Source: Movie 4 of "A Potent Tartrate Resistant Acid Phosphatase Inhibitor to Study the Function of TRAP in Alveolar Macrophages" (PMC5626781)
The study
The authors study tartrate resistant acid phosphatase (TRAP) in lung macrophages, test gold compounds as TRAP inhibitors, and use one of them, AubipyOMe, to ask whether TRAP plays a part in macrophage migration on osteopontin.

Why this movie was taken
It is one of four conditions, with or without RANKL pretreatment (used to induce TRAP) and with or without AubipyOMe. By the text and file order, this one is mouse RAW264.7 macrophages without RANKL, filmed with AubipyOMe (80 nM); no label in the frames states the treatment. Cells sit on osteopontin-coated chamber slides, are labelled with the dye CFSE (green) and are filmed by confocal microscopy overnight, with 1% zymosan added to stimulate movement. One picture was taken every 10 min. Movies were made with ImageJ and Imaris; the green balls are probably software markers of tracked cells. Lines are cell tracks, coloured by time (blue early, red late). The printed clock runs from 0:00 to 10:30 h in the usable frames. Single panel; scale bar 100 µm.

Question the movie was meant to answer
How much, and in what manner, do macrophages without RANKL pretreatment move on osteopontin when AubipyOMe is present?

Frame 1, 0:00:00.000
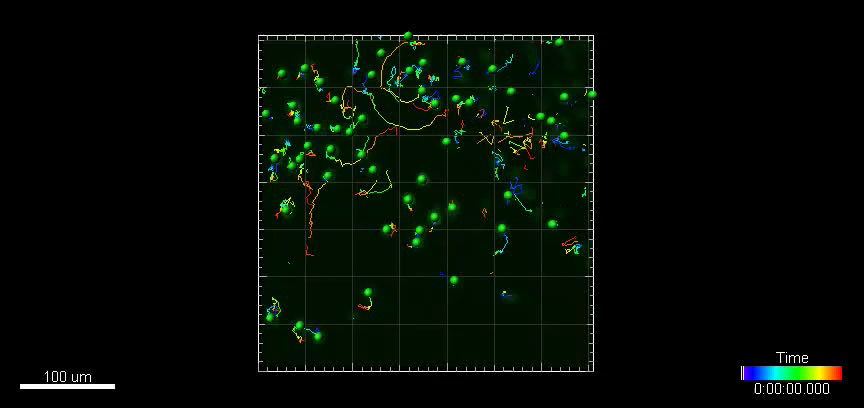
Macrophages crawl by gripping a matrix, extending actin-rich protrusions forward and releasing adhesions behind. Here RAW264.7 macrophages rest on osteopontin, which in other work engages αv integrins and CD44, with integrin binding tuned by osteopontin's phosphorylation. TRAP strips those phosphates, and in human macrophages its knockdown reduced migration on osteopontin (PMC9779928); whether that comes from a looser or a firmer integrin grip is unsettled. RANKL normally induces TRAP, but these cells, by the file order, had none, so any TRAP-dependent effect of AubipyOMe should involve basal enzyme; a gold compound may also hit other targets. Zymosan, yeast cell wall sensed through Dectin-1 and TLR2 (PMC1065330), supplies the stimulus to move. The experiment asks how much motility remains.

At time zero, some fifty marked macrophages lie mostly singly or in loose groups, denser in one half of the field. The markers hide cell shape, so spreading and polarity cannot be judged, and CFSE labels cytoplasm without reporting TRAP activity.

The overlaid tracks already show the whole recording, so they forecast movement rather than describe this moment. Most cells will wander within about 10–30 µm, doubling back as in local, undirected searching. A few late paths run far longer, including smooth arcs approaching 100 µm; these could be persistent migration, but passive drift or mislinked cells are also plausible.

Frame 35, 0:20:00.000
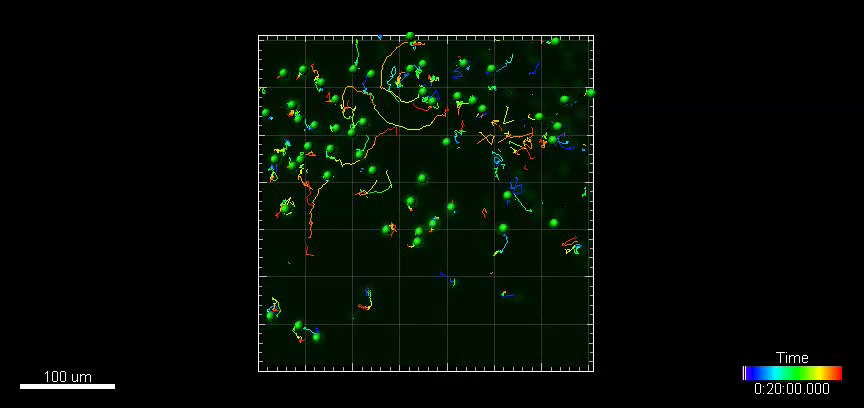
The macrophages stay largely anchored over these 20 minutes. Most shift by only a micrometre or two, and neighbours do not share a heading, which argues against both bulk drift and a common chemotactic cue. A minority are livelier: one cell in the loose central group slides about 7 µm toward its neighbours, and one near the edge of the crowded half creeps about 8–9 µm in small steps. That is about 0.3–0.4 µm/min, a pace compatible with crawling. Beside the second, a marker vanishes after 0:10 and one appears about 14 µm away at 0:20; with the crossing unmarked, this could be one fast cell or two neighbours.

Adhesions to osteopontin are probably turning over locally without the sustained front-to-back polarity needed to travel. Zymosan may also need longer to act, or may hold cells that have met particles. Without the paired control, this slowness cannot be credited to AubipyOMe.

Several markers vanish, but one returns at the same place and others leave later-timed tracks behind. Those cells probably dimmed or left focus, so lost markers are not evidence of detachment or death.

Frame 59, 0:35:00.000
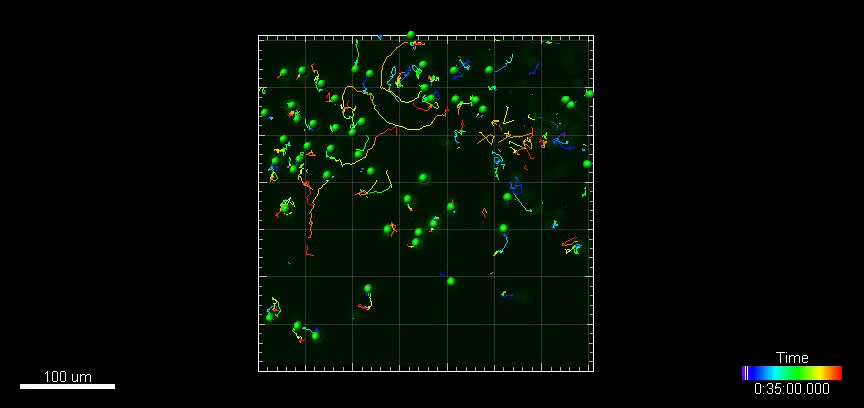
The macrophages remain in local, mostly stationary adhesion. Nearly every cell that can be followed over these 15 minutes ends within about 2–4 µm of where it began, and the loose central group keeps its spacing. Such small shifts could reflect lamellipodia probing while osteopontin contacts hold, but they are also close to tracking jitter. One cell in the crowded half appears about 12 µm away by 35 minutes, mainly in the last 5; that would be fast for these cells, so a switch to another cell is possible. No wave of zymosan-driven movement has begun.

A second marker appears about 9 µm from a cell near the margin. Division is possible, but no rounding or splitting is visible, so a neighbour coming into detection is equally plausible.

Three clustered cells on that side lose their markers together, leaving faint, blurred CFSE nearby, while markers appear elsewhere. This favours focus or detection changes over collective departure, and the changing count says little about survival or TRAP inhibition.

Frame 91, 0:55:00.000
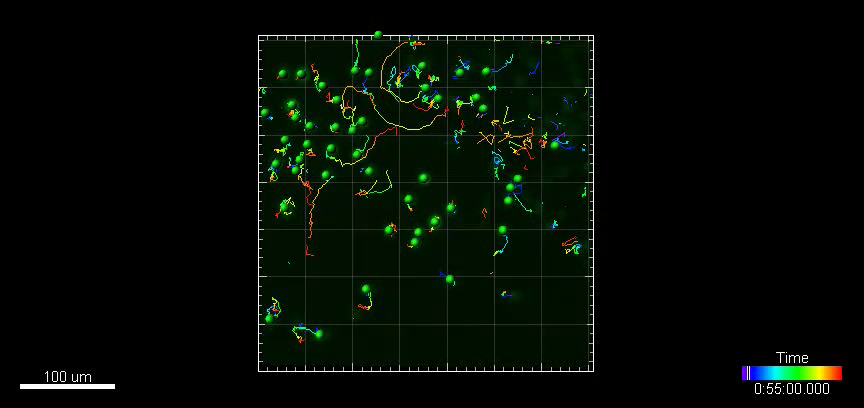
The macrophages still hold their ground, and the few that move do so in short bouts. In the crowded half, one cell advances about 7–8 µm between 35 and 45 minutes and then stops, while another nearby shifts a similar distance, about half of it in the last 5 minutes. This burst-and-pause pattern suggests that protrusions occasionally gain traction before the adhesions settle again. Most other cells, including the loose central group, end within a few micrometres of where they began, so zymosan has still triggered no general movement.

By 40 minutes two markers appear beside one existing cell, making a close trio about 9–12 µm apart that then barely shifts. One of the two was already marked at that spot until 30 minutes, and no cells are seen travelling in, so these are probably resident neighbours crossing the detection limit rather than macrophages converging on a particle; division would not readily explain two at once.

The markers near one margin disappear one by one without any tracked exit, so they offer no evidence of emigration or drug toxicity.

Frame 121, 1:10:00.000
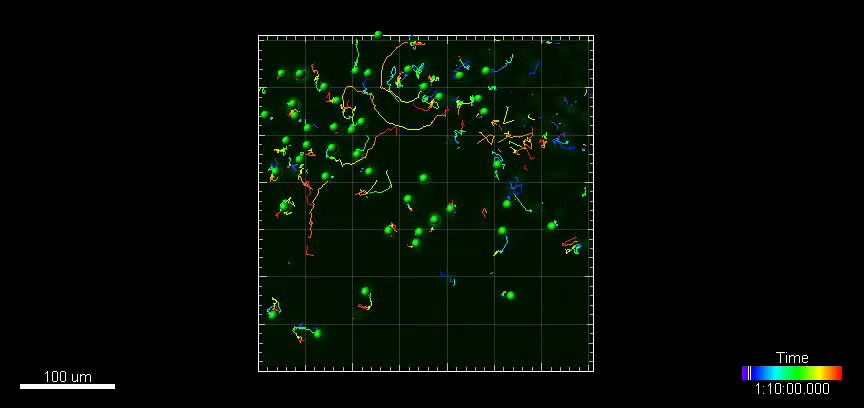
The macrophages still mostly stay anchored, with crawling confined to a few individuals. The loose central group barely shifts over these 15 minutes, so its osteopontin contacts continue to outlast any brief probing. In the crowded half, one cell creeps about 7–8 µm in small steps, and an isolated cell far from it moves about 6 µm. At roughly 0.4–0.5 µm/min, these look like slow protrusion–adhesion cycles, and their different headings again offer no sign of a shared cue. More than an hour in, zymosan has not visibly mobilised the population; whether AubipyOMe restrains it cannot be told from this condition alone.

The close trio on the sparser side loses its middle marker, then an outer one, while the third cell remains within about 3 µm. Elsewhere a marker appears where dim CFSE was already visible, so that macrophage was probably resident and became bright enough to detect. Loss by dimming or defocus is similarly likely, although detachment remains possible.

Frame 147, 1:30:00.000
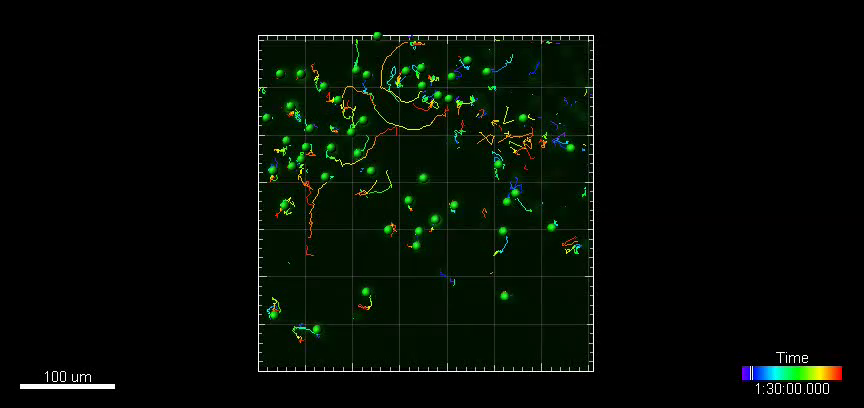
The macrophages are still mostly anchored, with slow crawling in a few individuals. In the crowded half, one cell advances about 8 µm, mostly in the first 10 minutes. Far away, the isolated cell in the sparse region that had become bright enough to mark by 1:10 loses its marker at 1:15, regains it by 1:20 and creeps on along one heading, ending about 7 µm from its start. At roughly 0.3–0.4 µm/min, both fit protrusion followed by slow adhesion release; that they happen to head the same way, so far apart and with still neighbours between, does not suggest a cue. One cell of the loose central group shifts 5–6 µm, mainly after 1:20, while the others stay within about 3 µm. Its osteopontin contacts are probably turning over on their own schedule, because the group does not move with it.

Near the sparser side, several markers appear around 1:20, one about 12 µm from a settled cell and in an area of earlier tracks. That favours resident macrophages becoming detectable again over arrivals or division. An adjacent pair loses its markers together without travelling, so detection is again the likelier cause than detachment. Zymosan has still produced no collective response.

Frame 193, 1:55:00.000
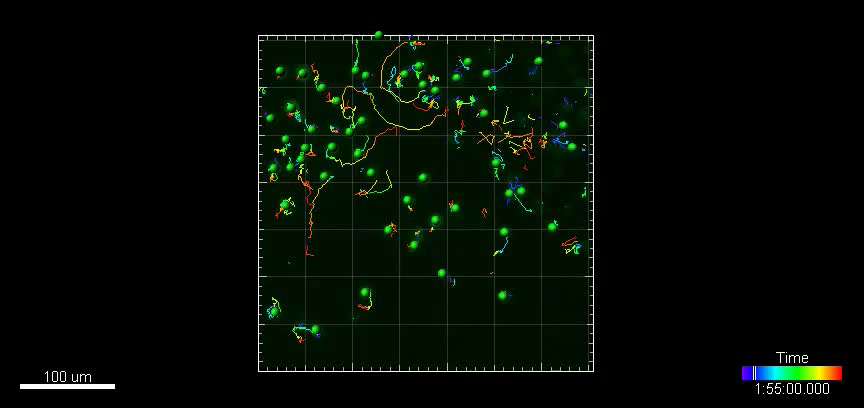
The macrophages remain largely anchored, with slow repositioning in a few cells. A close pair on the sparser side is the liveliest: one cell shifts about 9 µm, quickest before 1:40, while its partner creeps about 7 µm along a different heading. At roughly 0.3–0.4 µm/min, each is probably turning over its own osteopontin contacts, perhaps while jostling for space; neither sets out on a sustained path. A third marker sits beside them from 1:40 to 1:50, without approaching, then vanishes. Early tracks fill that spot, so a resident neighbour crossing the detection limit is likelier than recruitment or division.

In the crowded half most cells hold within about 4 µm, and a few move about 6 µm. The loose central group is nearly still. It loses one marker by 1:55, but faint CFSE persists there, supporting dimming or defocus over departure. Nearly two hours in, zymosan has produced no collective movement; AubipyOMe's contribution remains unknown.

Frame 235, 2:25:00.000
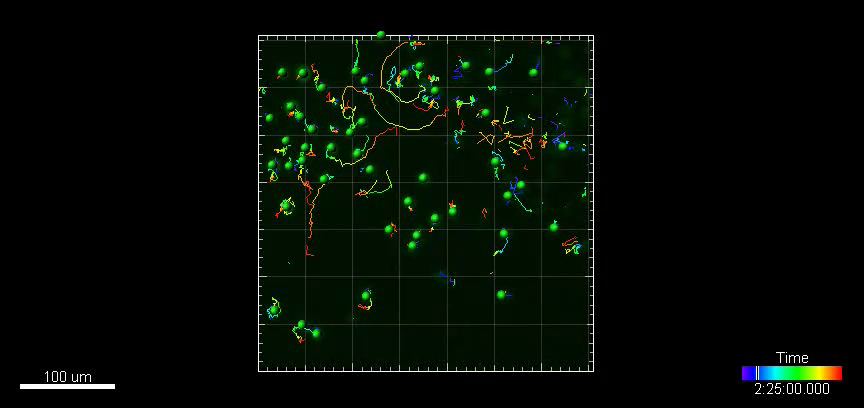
The macrophages remain mostly anchored, making small local adjustments. In the crowded half one cell creeps 5–6 µm between 1:55 and 2:15 and then holds, and the livelier member of the close pair on the sparser side shifts about 6 µm. In the loose central group one cell creeps about 4–5 µm by 2:05 and stops, while most others barely move, consistent with brief protrusion before the osteopontin contacts settle again. The marker this group lost by 1:55 returns at 2:00 within about 4–5 µm of its last place, so this cell probably never left.

At the far edge of the sparser side, one cell holds until 2:05, shifts about 10 µm by 2:10, then nearly stops. At roughly 2 µm/min this could be sudden release of a trailing adhesion, but a tracking switch is equally possible. Another apparent 13 µm move is not migration: two neighbours are marked together from 2:00, then only the second remains. A lone cell below the central group drifts back and forth by several micrometres before its marker vanishes, so its fate is unknown. Zymosan has still evoked no directed migration.

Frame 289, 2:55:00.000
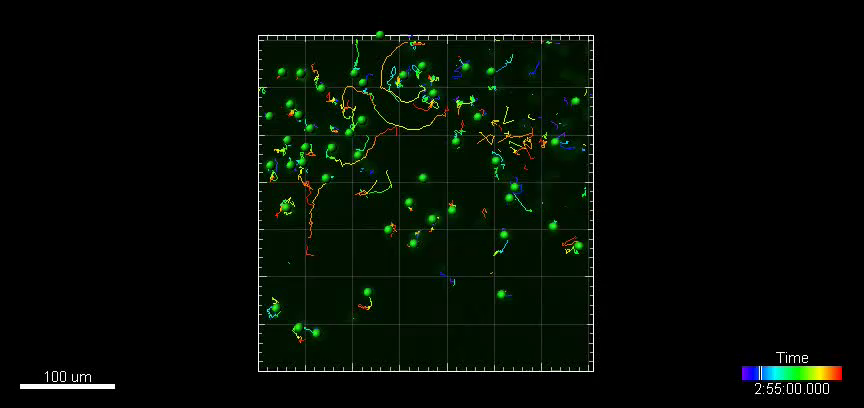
The macrophages are still mostly anchored, and the few that crawl do so at different times, as if each turns over its osteopontin contacts independently. In a close pair on the sparser side, apparently the one described at 1:55, one cell creeps about 7–8 µm, mostly after 2:40. Its partner shifts only about 3 µm, so the gap narrows from roughly 18 to 13 µm. This weakens my earlier suggestion of jostling for space; contact by protrusions or chance wandering would both fit.

Another cell holds until 2:40, then advances about 10 µm at up to about 1 µm/min, consistent with adhesions releasing after a pause. A third, near the margin, shifts about 9 µm between 2:25 and 2:40, then stops. All three move partly toward the crowded side, but they are too few to show chemotaxis, and their stationary neighbours rule out bulk drift.

The central group barely moves. It loses one marker without a tracked departure, so that cell's fate is unresolved.

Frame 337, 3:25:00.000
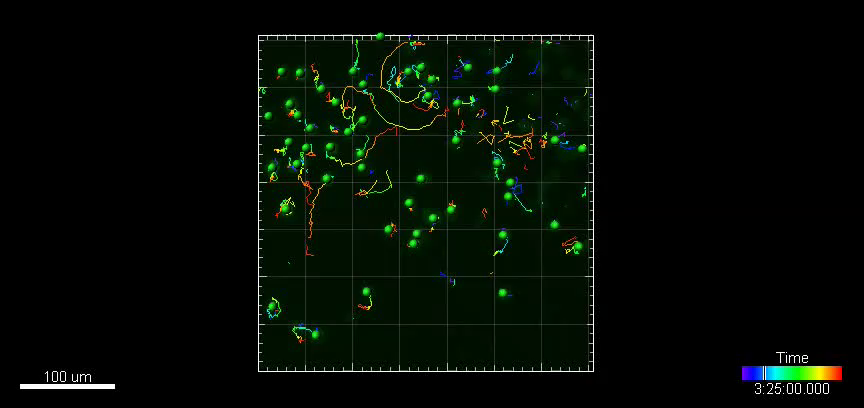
The macrophages remain mostly anchored, and those that crawl still do so independently. The close pair on the sparser side shows this best: its gap narrows from about 13 to 10 µm by 3:15, then one cell draws back at about 1 µm/min by 3:20, leaving about 15 µm by 3:25. The two therefore form no lasting attachment. Brief contact followed by retraction would fit, but protrusions cannot be seen, and chance wandering remains plausible.

In the crowded half, one cell holds until 3:00, advances about 8 µm by 3:15 and then stops. Others, one beside it and one nearer the margin, each cover about 6 µm on headings that differ from it. Such uncoordinated steps suggest local adhesion turnover rather than a zymosan gradient guiding cells.

The central group hardly moves. A marker appears there from 3:10, with an early track beside it, so the cell I left unresolved probably stayed in place. Another marker on the sparser side appears by 3:05, stays still, then vanishes by 3:25, again favouring changing detectability over arrival and departure.

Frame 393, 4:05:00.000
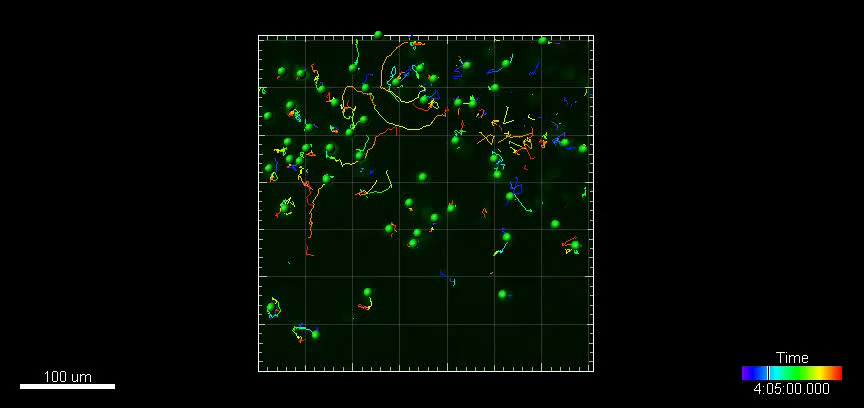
The macrophages remain mostly anchored, but one now crawls steadily instead of in a single burst. On the sparser side, this cell advances about 12 µm on one heading, mostly between 3:30 and 4:00, at roughly 0.4 µm/min. It has probably kept a front-to-back polarity for half an hour, so basal motility is slow but not abolished. Nearer the margin, another cell wavers by a few micrometres, then shifts about 8 µm between 3:50 and 4:00, as if osteopontin adhesions released after probing. The central group hardly moves, again arguing against a shared zymosan response.

In the dense cluster, one marker lands about 14 µm away between 3:40 and 3:50, then stays put. This could be rapid crawling, but a switch to a neighbour is as likely.

One partner of the close pair loses its marker by 3:40 while the other stays within about 3 µm, so renewed contact cannot be tested. New markers beside settled cells, with no tracked approach, are probably residents becoming detectable.

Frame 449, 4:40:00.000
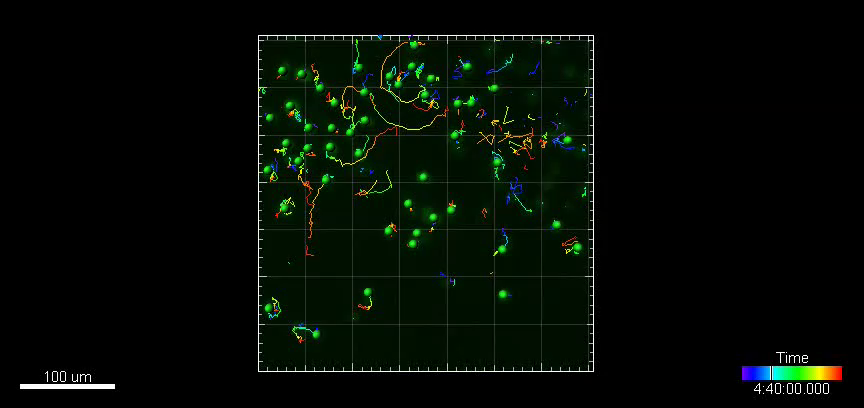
The macrophages remain mostly anchored, and the central group again holds within about 2–3 µm, so its osteopontin contacts outlast any probing. The clearest continuous mover is in the crowded half: one cell crawls about 10 µm in small steps between 4:05 and 4:35, roughly 0.3 µm/min, then stops, so it probably kept one leading edge for half an hour. On the sparser side a lone cell moves differently. It stays put until 4:25, is unmarked at 4:35, then reappears about 13 µm away at 4:40, near 0.9 µm/min. Because it lies along the same continuous track, one cell releasing its adhesions after a long pause is likelier than a switch, though the crossing itself went unmarked.

On that side too, a close pair narrows from about 17 to 13 µm by 4:25, mainly as one member creeps toward the other. The second then loses its marker, so contact cannot be tested.

Two markers appear by 4:15 without any approach and vanish within 20 minutes, as expected of residents crossing the detection limit rather than recruits. Zymosan still evokes no shared heading, and AubipyOMe's effect remains unresolved.

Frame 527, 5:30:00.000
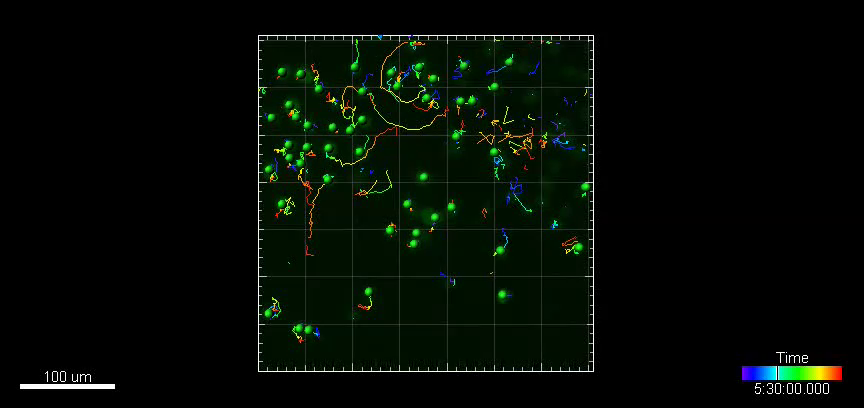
The macrophages remain mostly anchored, but several make out-and-back excursions that suggest separate adhesion cycles. At the sparser edge of the crowded half, one cell shifts about 6 µm by 5:05, then reverses and crawls about 11 µm by 5:30, reaching roughly 1 µm/min at the turn. Within the crowded half, a second crawls about 12 µm by 5:05 and turns back, ending about 4 µm from its start, and the cell that advanced 10 µm by 4:35 retraces about 8 µm. All three have probably rebuilt a leading edge on another side, searching rather than following a stable cue.

Far from the main groups, a macrophage becomes marked about 19–20 µm from a lone neighbour at 4:45. The lone cell is unmarked at 4:55, and by 5:30 the gap has shrunk to about 11 µm, mostly by 5:05. Attraction or chance wandering would both fit, if its identity holds through the gap. The initial distance makes division unlikely.

The central group holds within about 4 µm. Other markers appear without an approach and two vanish by 5:20 without travelling, so detection remains unstable. Zymosan still evokes no shared response.

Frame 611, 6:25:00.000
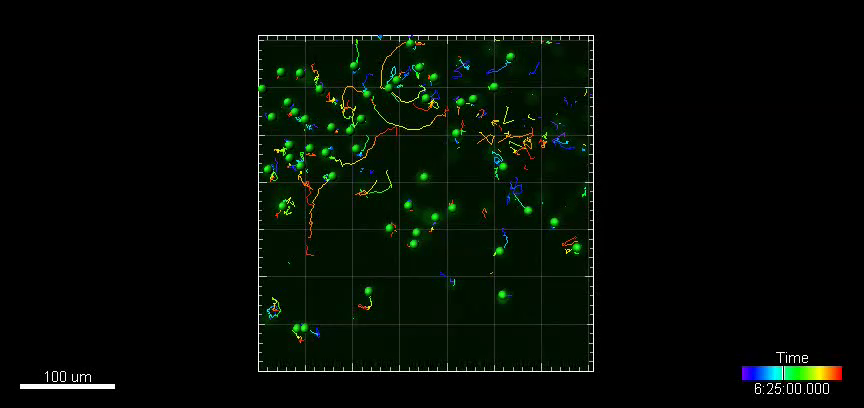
The macrophages remain mostly anchored, and the central group ends within about 2–4 µm of where it began, but one cell in the crowded half now migrates slowly through its neighbours. It covers about 16 µm over these 55 minutes in small, nearly continuous steps, about 0.3 µm/min, extending the return leg it began after 5:05. It has probably kept its polarity while osteopontin adhesions form in front and release behind, so AubipyOMe, if present, leaves some basal crawling intact. A neighbour ends about 5 µm roughly the other way, and two cells farther off advance about 8 and 10 µm in bouts and then stall or turn back, which argues against drift.

On the sparser side, a marker present at 6:05 is replaced by one about 20 µm away at 6:10. That would need 4 µm/min, about four times the fastest crawling seen here, so two linked cells are likelier than a burst; the second position is still marked, and still, at 6:25.

The far pair stays about 9–10 µm apart, close enough for membrane contact. Other markers come and go without travelling, so no recruitment by zymosan is evident.

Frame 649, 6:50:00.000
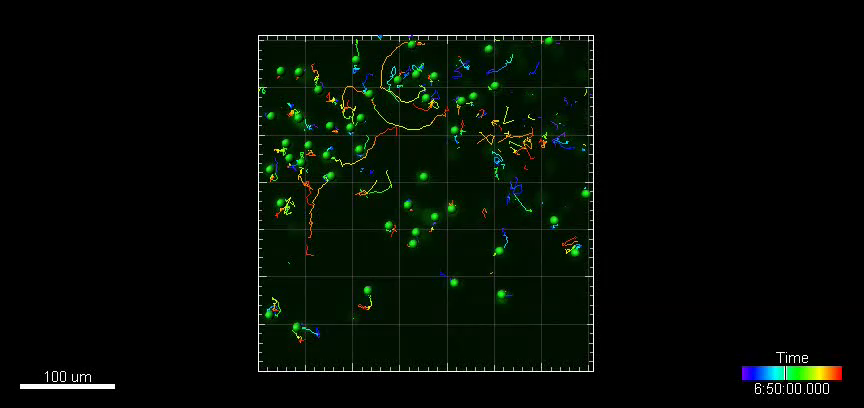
The macrophages still mostly hold their ground; the central group ends within about 1–3 µm of where it began, so its osteopontin contacts continue to outlast any probing. In the crowded half, one cell shifts about 8 µm, nearly all after 6:40, and another about 7 µm on a nearly opposite heading. Such short, uncoordinated steps again fit local adhesion release rather than guidance by zymosan.

The marker that jumped about 20 µm at 6:10 stays still until 6:35, then vanishes. It does not continue as a persistent migrant, which further favours two linked cells over a burst.

The far pair becomes one marker at 6:30, lying between their former positions before settling near the original cell. Touching cells counted as one would fit, but so would dimming of one partner; fusion cannot be inferred. Markers return beside older tracks near this pair and below the central group, favouring residents over recruits.

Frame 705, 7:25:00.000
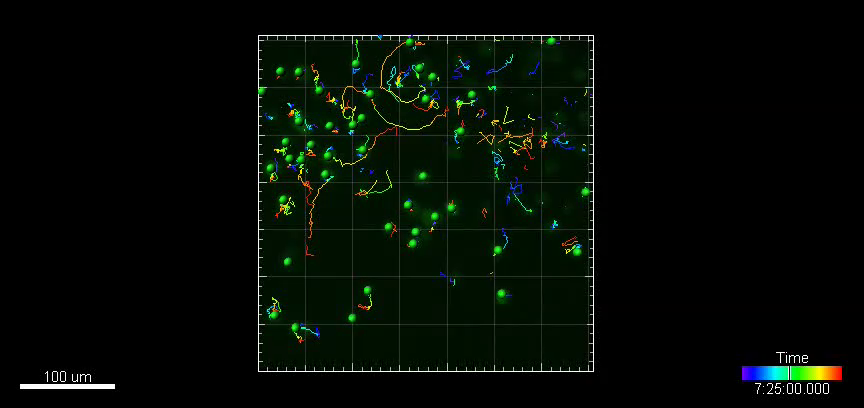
The macrophages remain mostly anchored, and the central group holds within about 1–2 µm, so its osteopontin contacts show no sign of loosening more than seven hours after the start. In the crowded half, one cell shifts about 6 µm between 7:00 and 7:10, then stops, consistent with a brief adhesion release that does not lead to sustained polarity. Another, at that half's lower edge, creeps about 6 µm over the full 35 minutes, roughly 0.2 µm/min, on a different heading. Slow creeping and short bursts therefore still coexist, with no common direction that would suggest guidance by zymosan.

A macrophage is newly marked in the empty area below the crowded half at 7:25, where blurred CFSE was already faintly visible at 7:20; it was probably out of focus nearby rather than a fast arrival. Below the central group, one cell shifts about 4–5 µm, then is unmarked by 7:10. No departure is seen, so dimming, defocus and detachment all remain possible.

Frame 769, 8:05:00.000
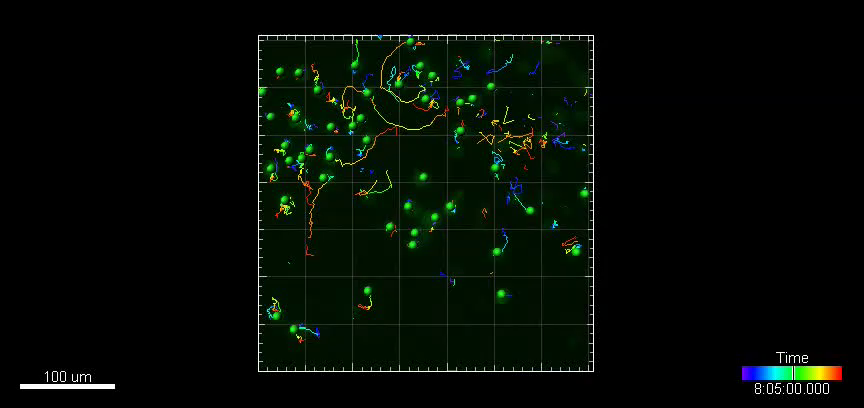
The macrophages remain mostly anchored, and the central group again holds within about 1–3 µm, so its osteopontin contacts outlast any probing even at eight hours. In the crowded half, one cell moves about 10 µm on one heading in two bouts: up to 7:35, then after 7:55, with a near-standstill between. It has probably kept its polarity through the pause while adhesions stalled and then released, rather than choosing a new direction each time. Its neighbours barely follow, so no zymosan gradient is evident.

On the sparser side, a macrophage first marked at 7:50 stays put until 7:55, then is placed about 23 µm away at 8:00. That needs over 4 µm/min along one straight link, far above the crawling seen here, so two linked cells are likelier than a burst.

The newly marked cell I noted at 7:25 is already unmarked shortly after 7:30. Another in that emptier area loses its marker by 7:35, leaving a faint CFSE speck; dimming or defocus fits, but detachment remains possible.

